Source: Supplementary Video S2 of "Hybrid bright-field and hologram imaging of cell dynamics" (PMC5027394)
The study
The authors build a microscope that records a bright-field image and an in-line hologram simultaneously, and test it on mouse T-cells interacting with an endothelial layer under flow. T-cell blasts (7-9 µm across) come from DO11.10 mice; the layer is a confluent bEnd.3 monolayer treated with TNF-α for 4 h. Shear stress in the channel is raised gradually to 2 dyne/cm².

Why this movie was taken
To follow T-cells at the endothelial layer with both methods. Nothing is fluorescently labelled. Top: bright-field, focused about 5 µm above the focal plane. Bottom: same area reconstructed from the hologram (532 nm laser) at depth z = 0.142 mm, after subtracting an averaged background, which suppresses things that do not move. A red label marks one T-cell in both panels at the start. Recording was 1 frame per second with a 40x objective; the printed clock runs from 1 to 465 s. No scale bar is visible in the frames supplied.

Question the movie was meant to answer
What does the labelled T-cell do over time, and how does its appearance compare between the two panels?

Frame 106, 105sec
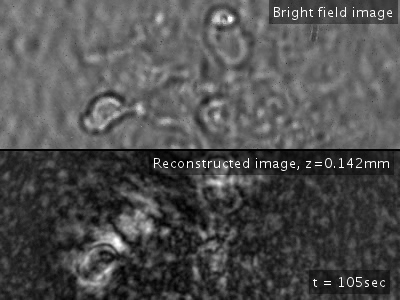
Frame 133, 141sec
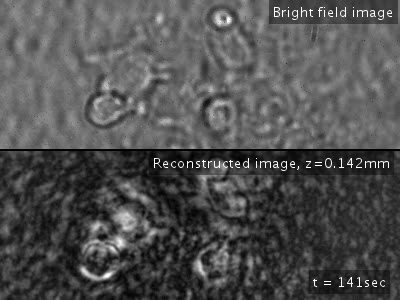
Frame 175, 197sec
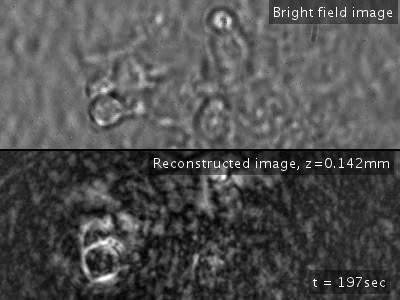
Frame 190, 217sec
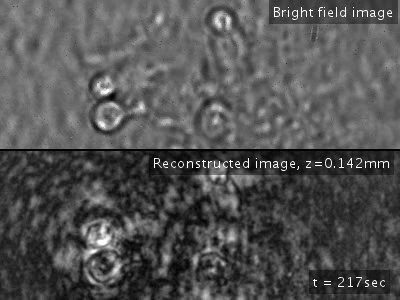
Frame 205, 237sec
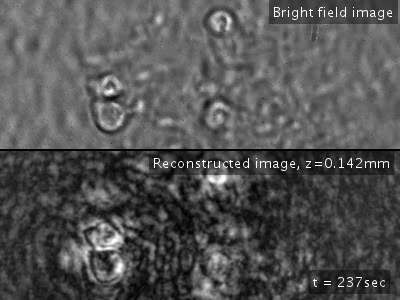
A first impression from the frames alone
A low-contrast cell gathers into a refractile body, as in a possible return to the upper surface. Frames show a broad faint disc with a forked trailing edge beside the stalked cell (117-141 s). A small bump at its margin grows into a granular lobe, then a bright bead, as the disc and fork fade (157-217 s). Optically this is the reverse of what the labelled cell does when it is stamped TEM. Reverse transendothelial migration is known for leukocytes. That it happens here is inference: contraction of a flat cell on the apical side could look alike.

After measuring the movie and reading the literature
A T-cell may climb back through the endothelium
In one of one event seen, a flat, faint T-cell shrinks over about 95 seconds while a bright bead grows at its edge, roughly the reverse of the crossing the authors marked in the same movie; it may have climbed back up through the blood-vessel cell layer, but its depth could not be measured.

The test that would settle this, the depth of the cell, cannot be run from the movie. It supplies one reconstruction plane without phase. What follows rests on one cell and one event.

Leukocytes normally cross an endothelial layer from the blood side to the tissue side, and the movie was published to show one T-cell doing that. A second, unlabelled cell appears to do the opposite. Between 105 and 125 s a broad, faint disc with a forked tail lies beside the stalked T-cell. At 129-137 s a bright point appears at its margin. It grows into a refractile body while the disc compacts, and the disc is gone by about 229 s. Faint area falls at 4 of 4 threshold choices; bright area rises clearly at 3 of 4, though not steadily. Repeated frames were removed and the background is stable.

The internal reference is the labelled cell. In its crossing, bright area falls from 835 to 333 px and faint area rises from 2466 to 3947 px. The unlabelled cell runs roughly the reverse. Its disc is fainter than the stalked cell and than both crawling cells of Video S1 (0 of 2 become so faint), and matches the labelled cell's earlier faint lobe. The stalked cell keeps its area where it could be segmented, so the bead is unlikely to have come from it.

Several measurements do not help. The disc is somewhat brighter than the stamped TEM disc and brightens further before vanishing, as contraction on top would predict. The hologram's filled or ringed appearance does not separate cells above from cells below. A waist between disc and bead is measured only in frames 130-154 and is partly contaminated. I therefore put full reverse crossing at about 55%, withdrawal of a partly crossed cell at 20% and apical contraction at 20%. The labelled cell itself seems to withdraw a faint lobe at 197-281 s. That the disc is under the layer, that it passes a junction, and any cause are inference.

The paper's text, Figs 1 and 2 and supplementary figures describe only forward steps. The nearest paper I opened, from the same laboratory and cells, reports pseudopods pulled back to the surface in 11 of 40 crossing T-cells and names reverse crossing as a possibility (PMC5810271). What remains new is one apparent return of a whole T-cell. Refocusing the raw holograms for frames 106-199 would decide it.

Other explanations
1) Partly crossed cell withdraws its lower part to the surface, about 20%. For: the same lab saw pseudopod retraction in 11 of 40 T-cells (PMC5810271); the labelled cell seems to do it here and its lobe has the same contrast as the disc; the high-contrast fork may be on top. Against: no bead is visible before about 129 s and it appears at the end away from the fork.
2) Flat cell on the apical side contracts and rounds up, about 20%. For: optical contrast reports thickness as well as depth; disc brightens as it compacts; no robust waist; hologram shape not specific. Against: bright material begins as a point at the margin rather than thickening centrally; 0 of 2 S1 surface cells are ever so faint.
3) Bead is a bleb or daughter of the stalked cell, or a second cell while the disc leaves, about 4%. For: bead touches the stalked cell at first. Against: stalked area unchanged where measurable; bead and disc change in opposite senses (Spearman -0.61 on autocorrelated ROI data).
4) Drift, splice or background-subtraction artefact, about 1%: seen in raw bright field, background stable.

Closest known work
PMC5810271 (opened at passages): nearest. Same laboratory, DO11.10 blasts on TNF-treated bEnd.3 under flow, DIC plus IRM. Cells below lose their dark rim in DIC; 11 of 40 T-cells in TEM pull subendothelial pseudopods back to the apical surface; mentions reverse TEM as a risk of long subendothelial crawling. Left as new: a whole cell apparently returning, n = 1, depth unproven.
PMC5431648 (opened at passages): T-cells cross blood endothelium similarly in both directions in transwells; calls reverse transmigration into blood vessels relatively rare and convincing only for some monocytes and neutrophils. Differs: population counts, chemokine-driven, inverted layers.
Abstract only, not opened: PMC4504024 and PMC8284598 (neutrophil reverse TEM in venules), PMC4956249 and PMC12523990 (monocytes), PMC6901223 (dendritic cells), PMC7753044 (neutrophils returning to brain vessels). Same direction, other cell types. My few abstract-level searches do not exclude a T-cell precedent.

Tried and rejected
Refocusing: cannot be run; one z, 8-bit intensity, no phase. Hologram filled/ring index as a depth sign: failed, because the labelled cell after TEM and the bead do not follow it. Waist profile: holds in frames 130-154 only and is contaminated by the stalked cell. Fixed ROI contrast: disc rises before falling and the bead ROI catches the stalked cell early. Third cell near 215,113: shrinks to a bright ring, then faint; contrast/background 10-12 to frame 217, 4.5 at frame 235, so more like going under or leaving than a second re-emergence; not counted. Flow direction not established.

